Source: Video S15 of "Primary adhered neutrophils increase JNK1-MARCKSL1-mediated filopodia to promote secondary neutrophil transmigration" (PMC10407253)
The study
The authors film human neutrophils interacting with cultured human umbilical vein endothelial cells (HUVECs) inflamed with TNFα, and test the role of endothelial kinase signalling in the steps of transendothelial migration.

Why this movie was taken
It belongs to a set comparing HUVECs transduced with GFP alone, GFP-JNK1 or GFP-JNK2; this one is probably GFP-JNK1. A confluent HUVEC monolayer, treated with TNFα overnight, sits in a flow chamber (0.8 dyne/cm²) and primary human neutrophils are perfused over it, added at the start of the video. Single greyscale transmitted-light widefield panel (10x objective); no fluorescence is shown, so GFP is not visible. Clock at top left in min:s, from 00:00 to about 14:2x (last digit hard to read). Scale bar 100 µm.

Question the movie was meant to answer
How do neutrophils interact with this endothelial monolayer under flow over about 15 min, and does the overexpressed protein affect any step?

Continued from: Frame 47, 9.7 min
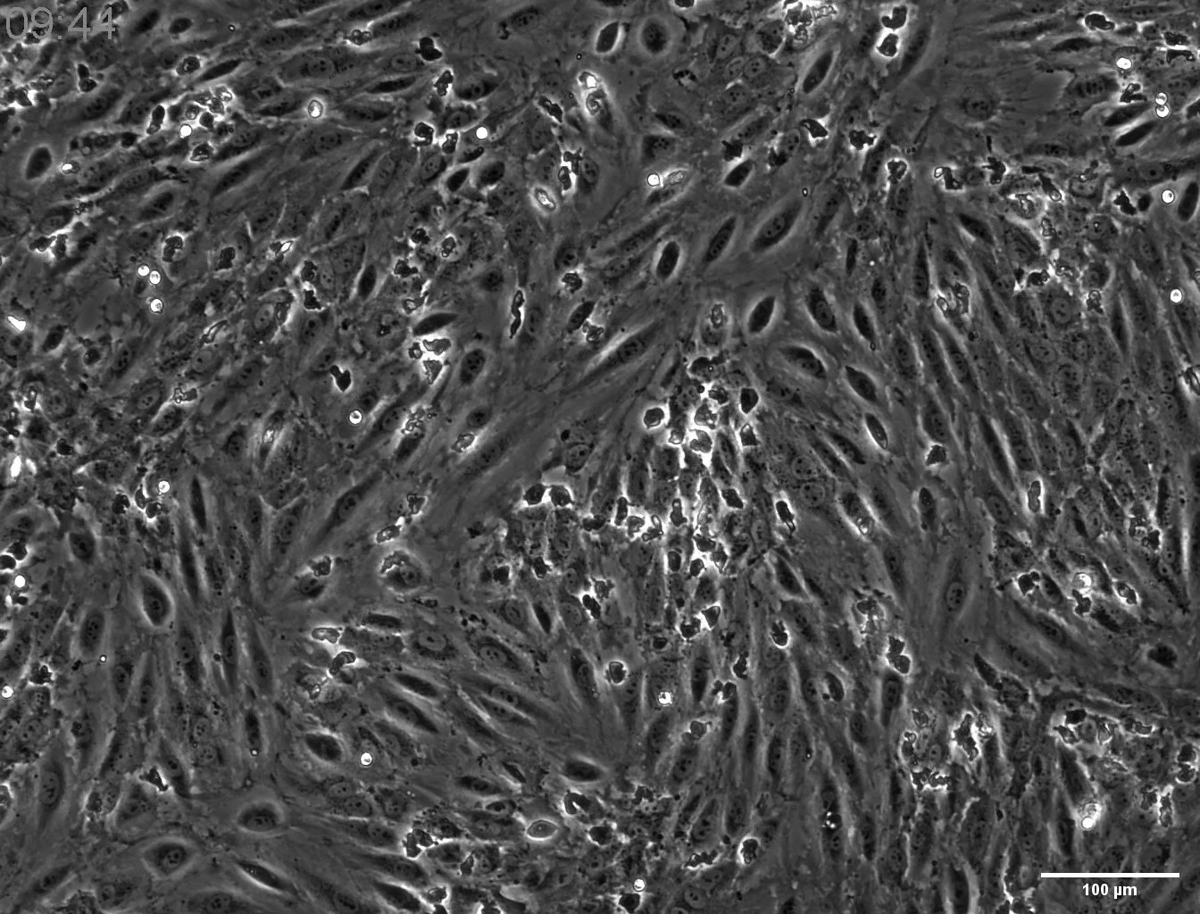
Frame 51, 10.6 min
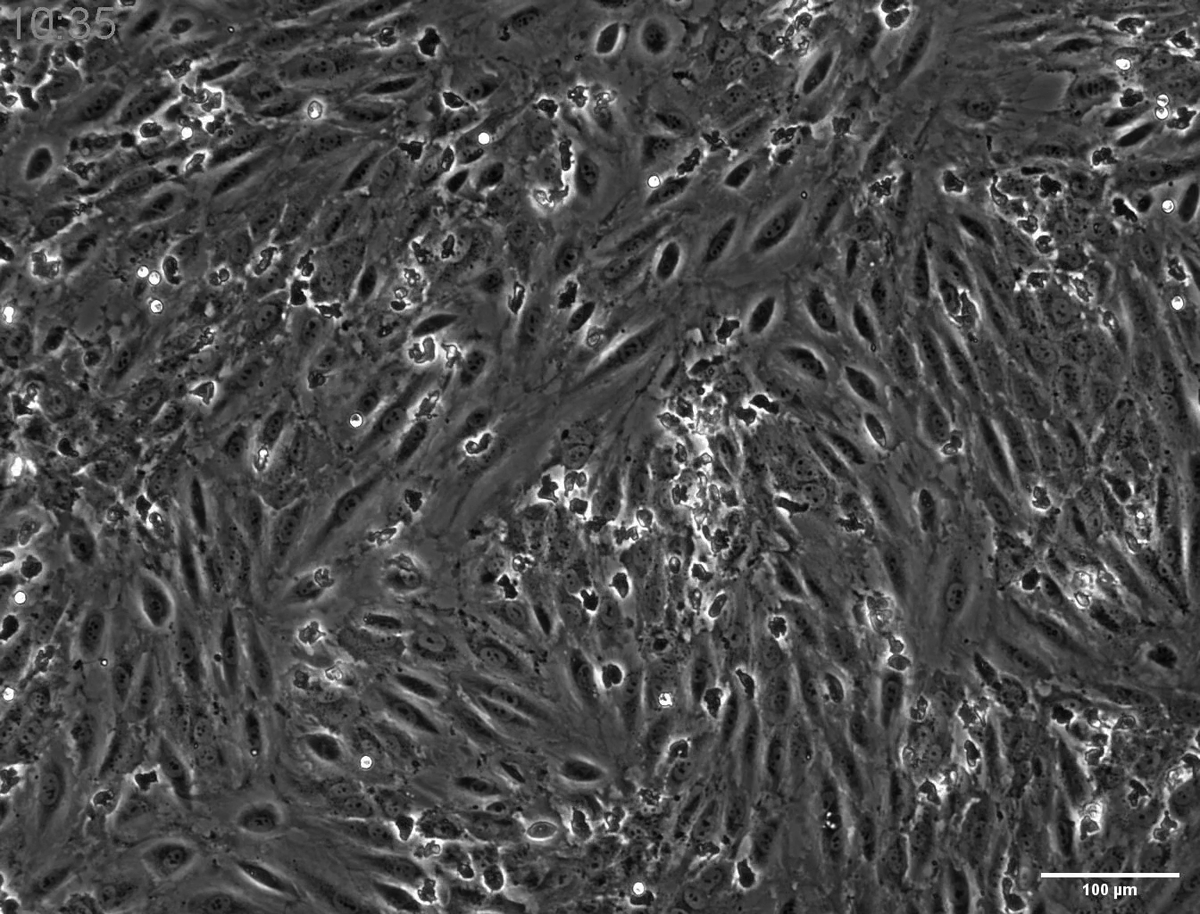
Neutrophils already phase-dark keep crawling, mostly probably beneath the endothelium, while few unentered cells remain to follow. The cell that travelled against the flow near the stationary round one now turns sideways, shifts about 17 µm in 50 s, and pales only in part as it spreads. Sharp turns and ragged shapes are typical of neutrophils under HUVECs and rare on top (PMC8167051), so its path favours a position below, although its shade does not settle it. Many compact dark bodies on the ridge become paler and thin-edged too.

The reverse also occurs. Left of the ridge, a grey neutrophil contracts into a dark body by 10.2 min, then moves several micrometres and regains a bright rim by 10.6 min. Darkness therefore tracks cell thickness as well as position, so earlier calls based on darkening alone are less secure.

Late entry probably continues: below the ridge a neutrophil loses its bright cap by 10.2 min and stays dark. A bright spindle beside an upper-middle round cell disappears, through entry or detachment.

The trio and most other round cells barely move, consistent with poor activation. The smooth patch below the trio does not grow.

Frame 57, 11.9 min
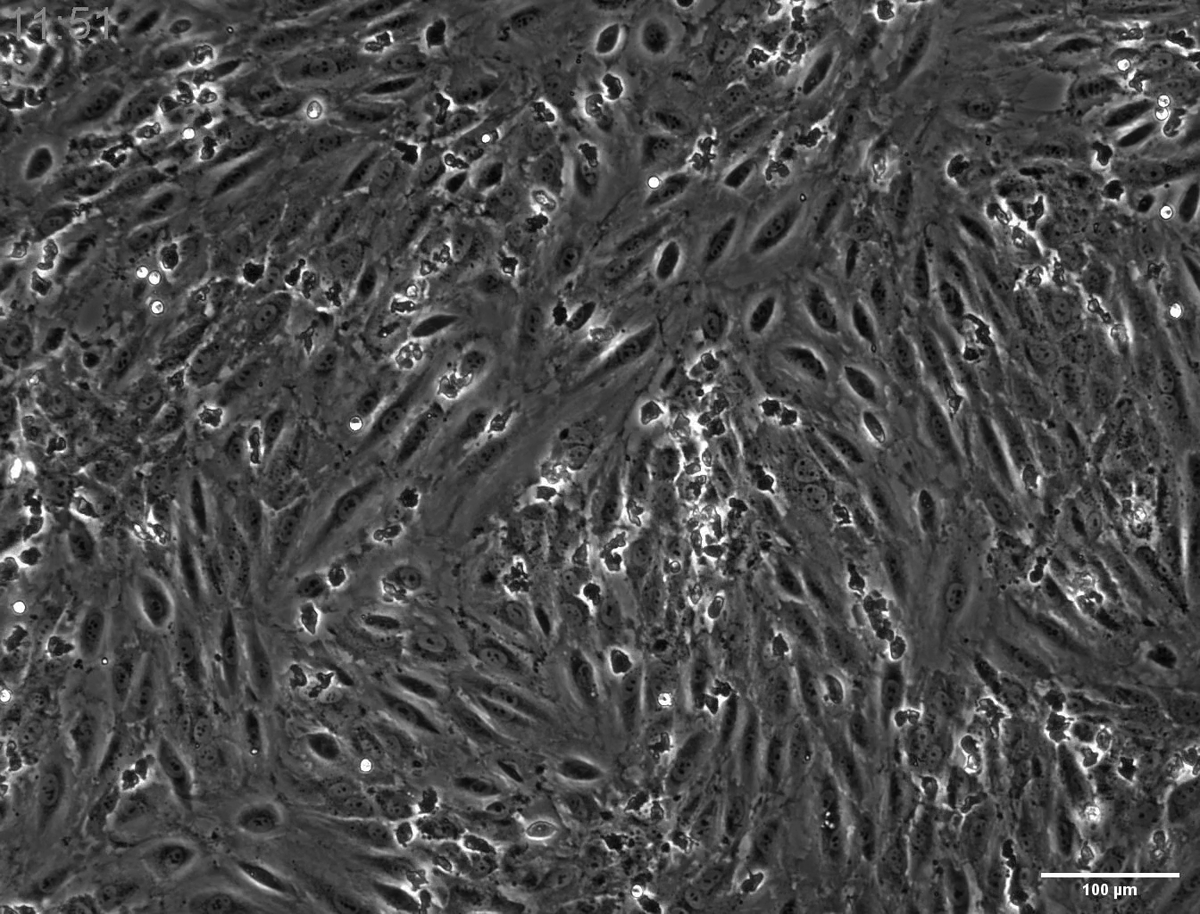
Neutrophil traffic is now mostly crawling by cells that have already left the round state, probably largely beneath the endothelium, with no clear new landings. Left of the ridge, two neighbouring dark cells part along the flow axis, one moving about 24 µm against the flow and the other about 15 µm with it. The cells themselves must therefore drive the motion, at roughly 0.2 to 0.3 µm/s.

The endothelium may be guiding some of this movement. A ring-shaped neutrophil narrows into a spindle and advances about 20 µm along the long axis of neighbouring endothelial cells, and a pale cluster right of the ridge becomes dark bodies in single file parallel to them. Cell borders, or channels beneath the sheet, could provide such tracks.

Shape still cycles: near a nucleus left of the ridge, a pale, spread neutrophil becomes compact and dark as it moves off, again limiting what darkness says about crossing.

The trio and most round cells stay put; a few near the field edges slip about 5 µm downstream. The smooth patch does not clearly widen.

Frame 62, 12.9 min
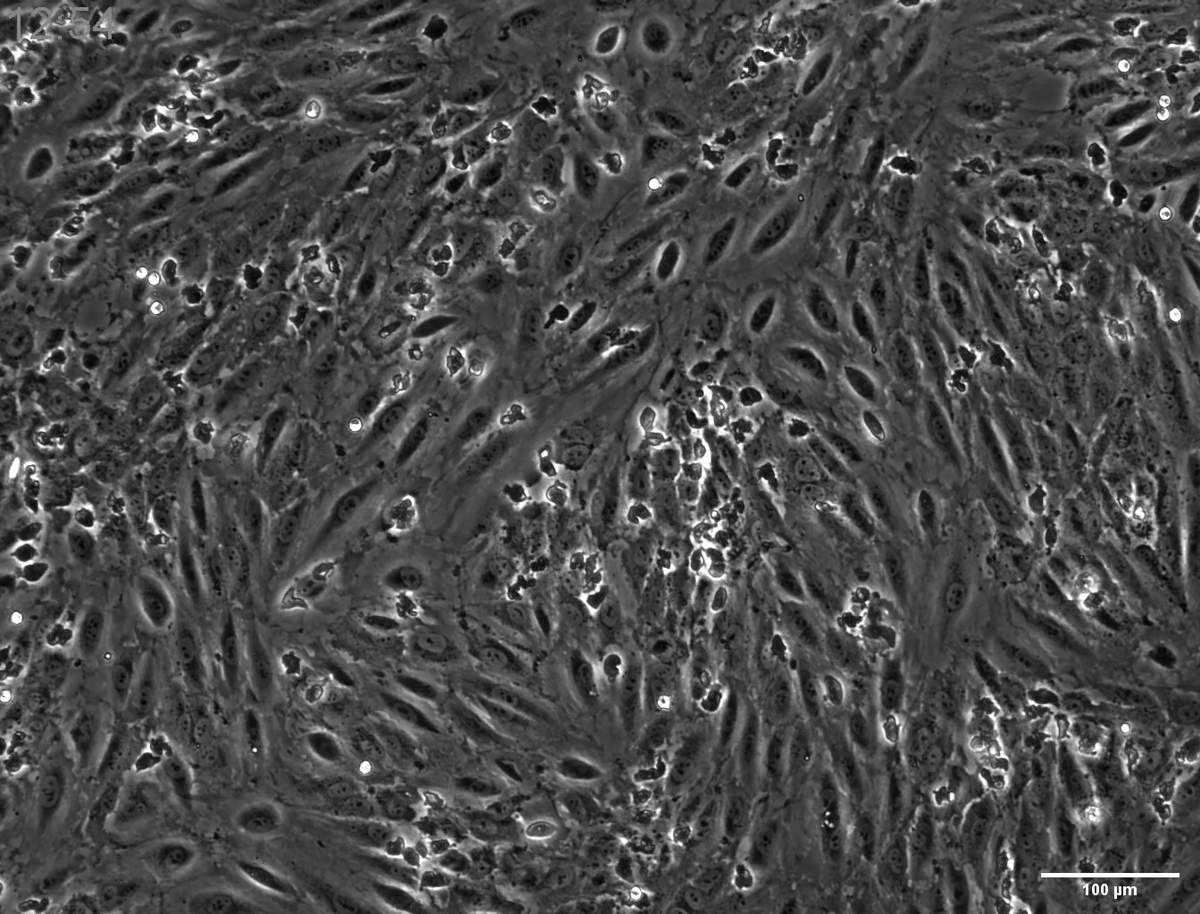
Neutrophils that have already changed shape are still crawling, and some are now gathering rather than dispersing. Right of the ridge, the single file of dark bodies draws together into a compact cluster, so my earlier inference that they were following tracks is weaker. Left of the ridge, others assemble into a rosette by about 12.7 min, and two separate dark cells close up until they touch. Neutrophils are known to attract one another with LTB4, but a shared sticky patch or chance meetings of crawling cells could also do this. The opposite happens close by, where a bright clump resolves into separate dark bodies.

Shape change remains rapid. A dark, rounded cell at the top of the ridge holds until 12.7 min, then turns pale and elongated within 13 s, probably by spreading. In the group at the ridge's left edge, a fully dark neutrophil beside a large nucleus shows a bright bead by 12.9 min, as if part of it were rounding up. The spindle following the endothelial long axis advances only about 10 µm more, then shortens and becomes lobed, as if it had paused.

The trio and most round cells barely move, still fitting poor activation. The smooth patch below the trio persists, and no other lasting opening appears.

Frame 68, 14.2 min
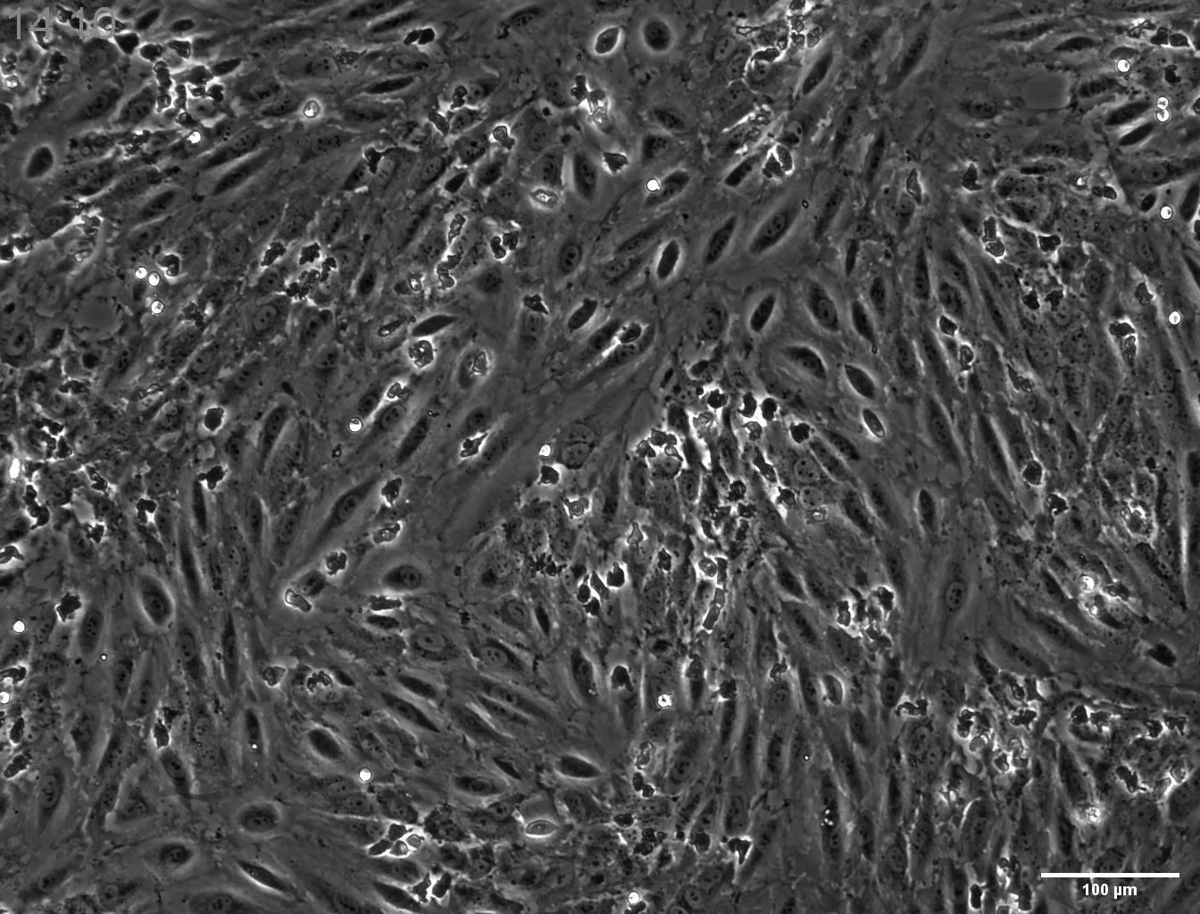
The system ends with most shape-changed neutrophils still crawling, probably many beneath the sheet, and almost no unentered cells joining them. Left of the ridge, a small dark neutrophil travels for about 35 µm in 77 s, parallel to the long, elongated endothelial cells. At nearly 0.5 µm/s this partly restores the idea that cell borders or subendothelial channels guide crawling. Another dark cell leaves an endothelial nucleus and moves about 16 µm, mostly across the flow, so its own actin and integrins must drive it.

The gathering I described last time looks temporary: one rosette separates into two cells, and the rosette and cluster beside the ridge loosen. That weakens, but does not exclude, LTB4-driven swarming.

One neutrophil reverses the usual sequence. Beside a large nucleus, the bead that formed on a dark cell grows as the dark body shrinks, until only a round, refractile cell remains by about 13.6 min. It either rounded up on top without having crossed or came back out through the sheet; the optics cannot tell these apart.

The trio stays, while two other round cells slip about 6 µm downstream, still fitting arrest without activation. The smooth patch persists with sharper edges. Without the control movies, JNK1's effect remains untested here.

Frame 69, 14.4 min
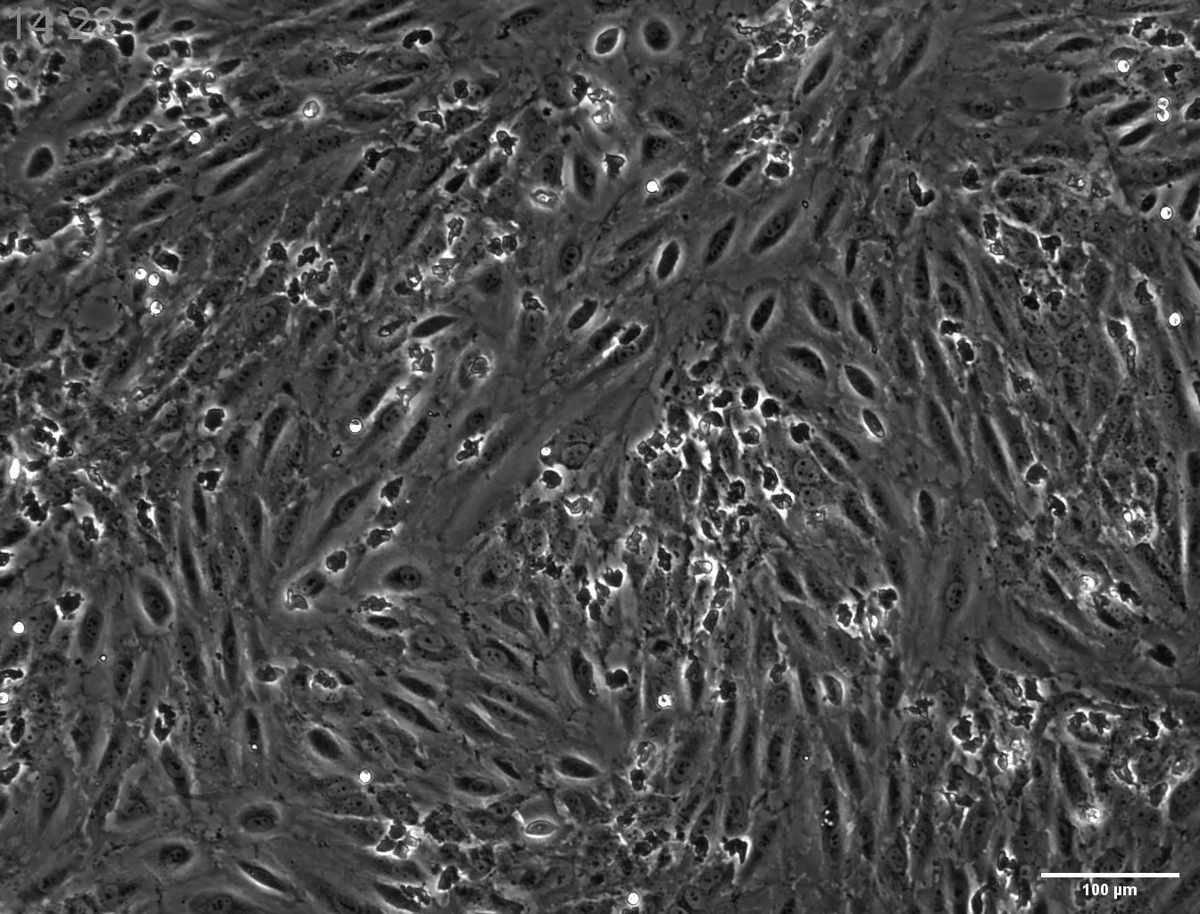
Over these last 13 s, the neutrophils that have already changed shape keep remodelling, with little net travel. Near the granular area to the right, a pale, elongated cell contracts into a compact, dark, curved body almost in place, while a bright-edged, U-shaped cell beside the lower-right cluster becomes ragged and loses much of its halo. Left of the ridge, a pale, spread cell also turns dark and compact. The neutrophil that had rounded up beside the large nucleus now shrinks back to a bead with a dark crescent, as if spreading or entering again. Such rapid cycling probably reflects actin-driven extension and retraction. It again shows that darkness alone cannot prove passage under the sheet.

The cluster right of the ridge persists with rearranged members, neither clearly dispersing nor recruiting. The trio and most other round cells stay put, consistent with adhesion without full activation. I see no clear new landing. The smooth patch below the trio is still there, so a small gap at that spot remains possible; elsewhere the sheet looks continuous. Apparent entry has therefore largely given way to local crawling and reshaping, but this movie alone cannot attribute any step to JNK1.

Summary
TNFα-inflamed endothelium captured flowing neutrophils, and most then changed shape and probably crossed. Selectin tethering, chemokine-triggered β2 integrin arrest and actin-driven polarisation are known from other work; only their outcomes appear here.

The monolayer was nearly bare until the wave arrived at about 1.7-1.9 min, but a few neutrophils were already there: one crawled, and one turned from refractile to dark by 1.9 min. Capture then far outpaced loss, with roughly 100 bright cells by 3.0 min and a plateau near 130-150 at 3.4-4.9 min. The first candidates from the wave appeared at 3.4-3.8 min. From about 5 min apparent entry outpaced landing, and bright cells fell halfway by about 6 min. At 5.9 min one neutrophil had shrunk to a bright bead and then turned wholly dark, within about 40 s. By 9.7 min ragged, phase-dark neutrophils dominated and new arrivals were rare. They kept crawling, often against or across the flow, so their own motility drove them. The change is reversible: the group's first candidate regained a bright cap by 5.3 min, and a dark cell became round and refractile at 12.9-13.6 min. Darkness therefore cannot alone prove crossing. The endothelium stayed largely continuous, except for a smooth patch that opened at 7.8-8.3 min and persisted, perhaps a gap or thin lamella.

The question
The movie answers the question partly. It shows clearly how neutrophils interact with this monolayer: arrival and arrest (1.9-3.8 min), conversion from refractile to phase-dark bodies (3.8-9.7 min; compare 3.8 with 6.6 and 9.7), and continued crawling to 14.4 min. Crossing is probable for many cells: this assay scores bright cells as adherent and dark ones as transmigrated (PMC7911467), and ragged shapes with frequent turns are typical below HUVECs (PMC8167051). It is not proven for each, and the route, junctional or transcellular, is unresolved. Rolling is suggested only by a few cells, such as a stop-and-go cell at 6-7 min that averaged about 1.6 µm/s at first.

The movie does not answer whether the overexpressed protein matters. It shows no GFP or filopodia, and its identity as GFP-JNK1 is itself probable. Two other flow movies from the same paper show the same sequence, with lower peaks (about 90 and 115 bright cells) and a similar fall to half, roughly 2 min after the peak. They carry no condition label and each is one field, so the difference cannot be assigned to JNK1. Labelled, replicated GFP and GFP-JNK2 counts are needed.

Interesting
1. A minority of neutrophils stay round and refractile, including the upper-left trio, in place at 9.7 and 14.4 min while a fourth member of their string spread and darkened at 7-8 min. They may be poorly activated, dying, or on endothelium lacking signals. The persistence is certain, the cause is not. Test with viability and active-β2 integrin labels, and added chemokine.

2. Neutrophils accumulate on the granular central ridge (from 2.1 min to the end), and early strings follow the flow. In similar monolayers, uneven ICAM-1 sets such hotspots (PMC9827561); stressed endothelium or secondary capture could also contribute, and rearrangement and clumps also make strings. I am confident of the patchiness, but not its mechanism. Map ICAM-1, VCAM-1 and E-selectin, and block L-selectin or PSGL-1.

3. A dark neutrophil rounds up into a refractile cell at 12.9-13.6 min and shrinks again by 14.4 min, while rosettes of dark cells gather and loosen within a minute or two. Brief re-emergence through the sheet, or rounding by a cell that never crossed, could explain the first; transient LTB4 signalling the second. The optical change is certain, the causes are not. Test with confocal imaging of labelled neutrophils and VE-cadherin, which would also settle crossing, and with LTB4-receptor blockade.

